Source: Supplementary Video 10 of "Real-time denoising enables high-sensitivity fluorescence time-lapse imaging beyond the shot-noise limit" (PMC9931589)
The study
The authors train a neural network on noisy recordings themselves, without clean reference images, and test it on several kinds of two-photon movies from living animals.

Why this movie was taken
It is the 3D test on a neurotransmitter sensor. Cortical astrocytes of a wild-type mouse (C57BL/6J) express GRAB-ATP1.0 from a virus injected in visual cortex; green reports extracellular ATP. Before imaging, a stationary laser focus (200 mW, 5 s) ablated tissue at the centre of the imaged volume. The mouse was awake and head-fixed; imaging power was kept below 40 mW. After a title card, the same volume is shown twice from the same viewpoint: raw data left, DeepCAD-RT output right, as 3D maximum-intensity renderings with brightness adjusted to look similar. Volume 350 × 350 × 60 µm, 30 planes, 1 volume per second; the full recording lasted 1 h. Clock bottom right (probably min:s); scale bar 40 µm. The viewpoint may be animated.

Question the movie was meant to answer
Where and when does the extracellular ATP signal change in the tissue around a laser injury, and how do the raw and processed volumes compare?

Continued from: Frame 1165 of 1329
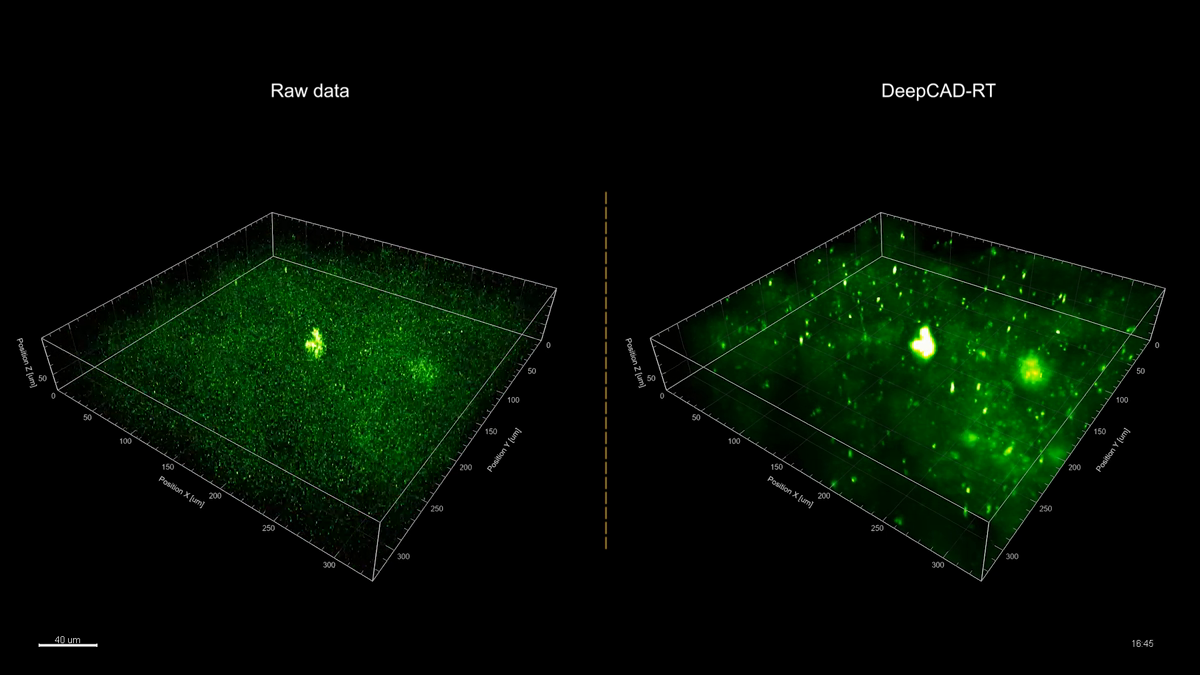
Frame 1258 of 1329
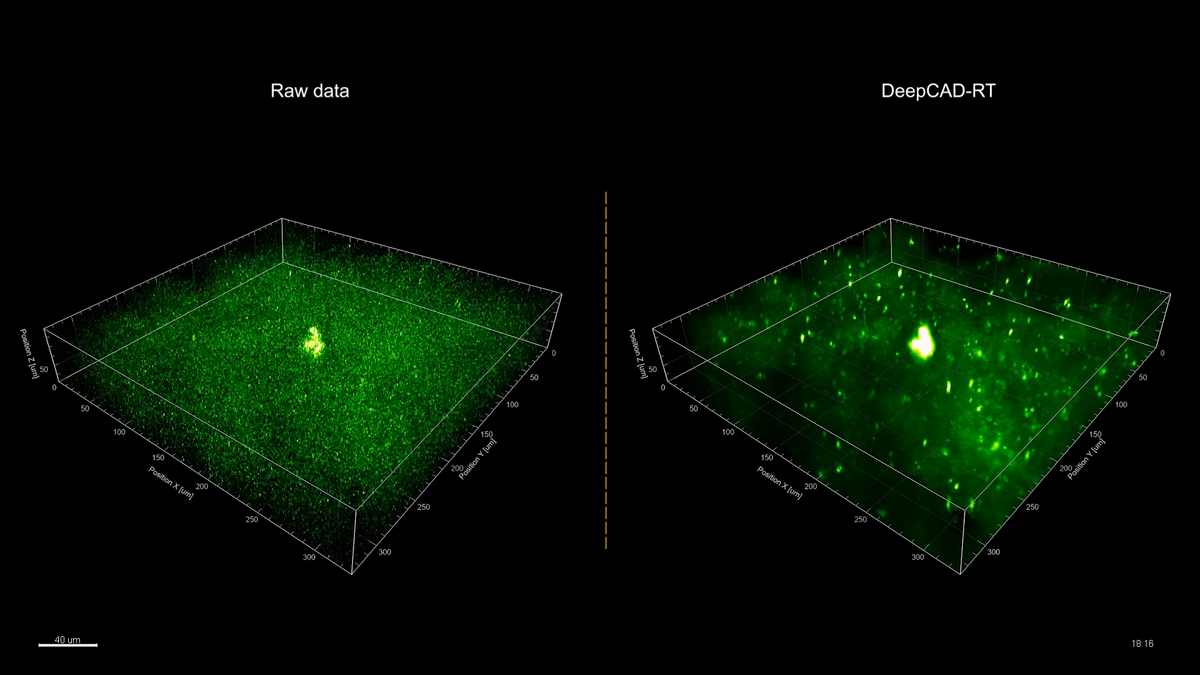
The cortex ends its last strong ATP signal and enters a quiet stretch. The patch some 100 µm from the core holds its strength and width from 16:45 to 17:00, then drops by half within about 12 s, to a faint remnant by 17:18, and is lost by 17:30. A plateau followed by such a quick fall suggests that the source kept releasing ATP and then stopped, leaving diffusion and ectonucleotidases to clear what remained. It also means sensor unbinding is fast enough not to account for the minute-long plateau.

The second, weaker patch nearer the active corner peaks at about 16:54 and is gone by 17:12; it is visible in the raw volume too. A small spot shows across the core in the processed volume at 16:57–17:00 and fades over the next half minute. No comparable burst follows through 18:16, only faint changes in the glow. The raw haze thickens late without a matching rise in the processed volume, so it is not evidence of rising ATP. The core stays bright throughout, again behaving unlike a clearing ATP pool.

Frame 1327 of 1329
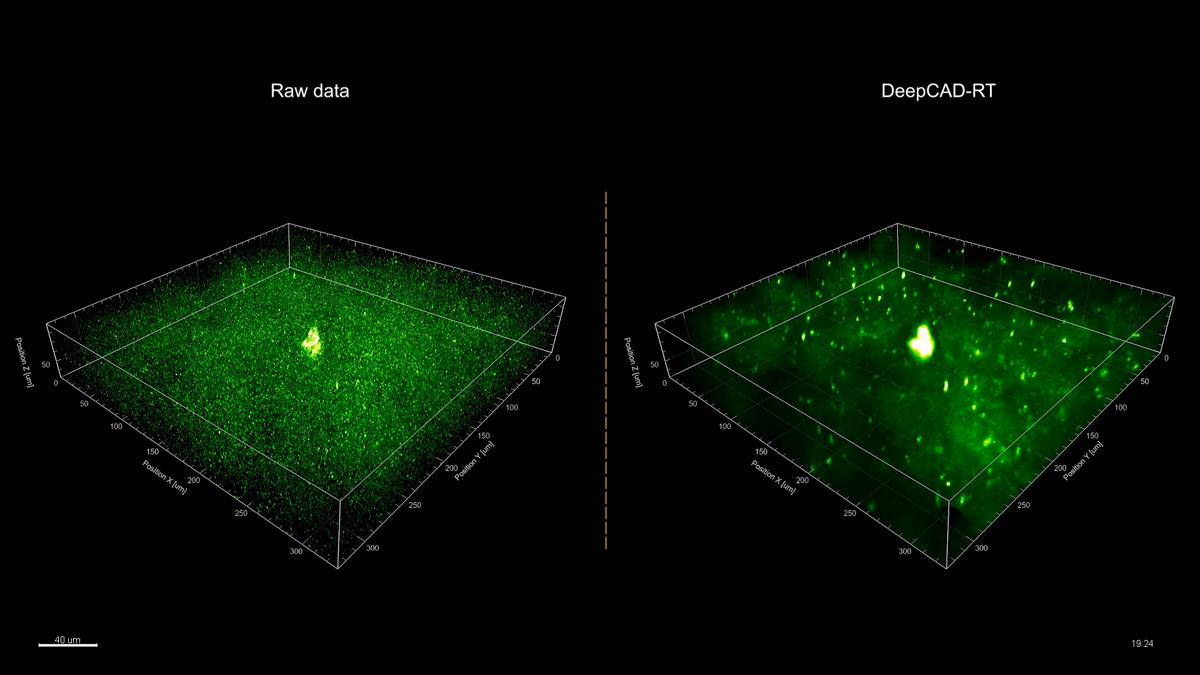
The cortex closes the shown recording with one weak, brief ATP release and no strong one. A soft patch about 20–25 µm wide, toward the far edge on the active side and roughly 120 µm from the core, is absent at 18:28, begins about 18:33, peaks at 18:39–18:45, is dimmer at 18:51 and nearly gone by 19:01. The raw volume only hints at it. It lies close to, but apart from, the spot that fired repeatedly some 100 µm from the core, so other sites can still release ATP during a lull. The uneven glow in the active corner persists to 19:24 without a distinct burst, as expected from denser sensor expression or steady low ATP.

Over these 19 minutes, extracellular ATP rises at scattered sites for seconds to minutes, several of them more than once, with no visible front leaving the burn. The core shows no fading, so it is probably mostly stable fluorescence from damaged tissue. Denoising reveals weak events, while the raw volume confirms the strong ones. Whether the injury causes this release remains open without a pre-burn recording.

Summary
Cortical astrocytes carry GRAB-ATP1.0 on their outer membrane, so local brightening reports ATP binding from the extracellular space. Cells normally keep ATP inside, and ectonucleotidases break down what escapes; release should therefore give a local, temporary signal. At 0:00 the injury core is already bright and a first ATP event is under way. Most rounded patches then rise within about 3–6 s and many fade within tens of seconds. From 7:21 some signals last longer: a lobed patch near the core persists for nearly three minutes, and an intense edge patch from 8:15 to about 9:50. Some places release repeatedly: an edge site at 1:48, 2:09 and 8:15, with further releases at or beside it from about 12:15 and 15:45, and a spot about 100 µm from the core at 6:33, 11:05–11:50 and 15:57–17:10. Weaker stretches separate these, and only a brief, faint event appears at 18:33. Sustained patches spread little, probably because release and clearance balance. The core shows no fading and is probably mostly stable fluorescence from damaged tissue. The ATP source cells are not identified.

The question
The movie answers this partly. Extracellular ATP rises at scattered sites, from about 25 µm to roughly 150 µm from the core, more often on one side, throughout the 19 minutes shown. No front leaves the burn at about 3 s sampling, unlike the ATP wave that spreads concentrically from a stimulating electrode in mouse cortex (PMC7398694), although the earliest response was not recorded. Frames 205–328 show brief and repeated events, 604–835 sustained ones, and 1000–1258 late ones; frame 670 shows two at once. Raw data confirm the strong events (frame 670), while processing clarifies weak events and fixed points, some of which the raw volume cannot verify. In the paper's Supplementary Video 9, similar patches also appear in a reference with ten times the photons, which supports the processed patches. Without pre-burn or uninjured recordings, injury cannot be shown to cause the release.

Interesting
First, ATP signals come in short and minute-long forms. Short ones could be single releases, and long ones continued release or overlapping sources. I am confident that durations differ, but not why. Blocking ectonucleotidases, or candidate release routes such as pannexin channels, while measuring rise and decay would test this.

Second, at least two sites fire several times, minutes apart, and activity favours one side of the core. This could mean a few release-prone cells, but uneven sensor expression could produce the bias. I am confident of the repeats, less so that each is a single cell, and unsure of the bias. Event maps normalised to expression, with an ATP-insensitive control sensor, would help, as would astrocyte and microglial calcium imaging to find the source.

Third, separate sites sometimes fire together or seconds apart (2:31–2:49, 5:20–5:23, 6:33–6:51, around 11:45) without a visible front between them. Purinergic calcium signalling could link them, but chance is equally plausible. Comparing event timing with shuffled data over the full hour, with and without P2Y1 blockade, would test coupling; the blocker's effect on the P2Y1-based sensor must be controlled.

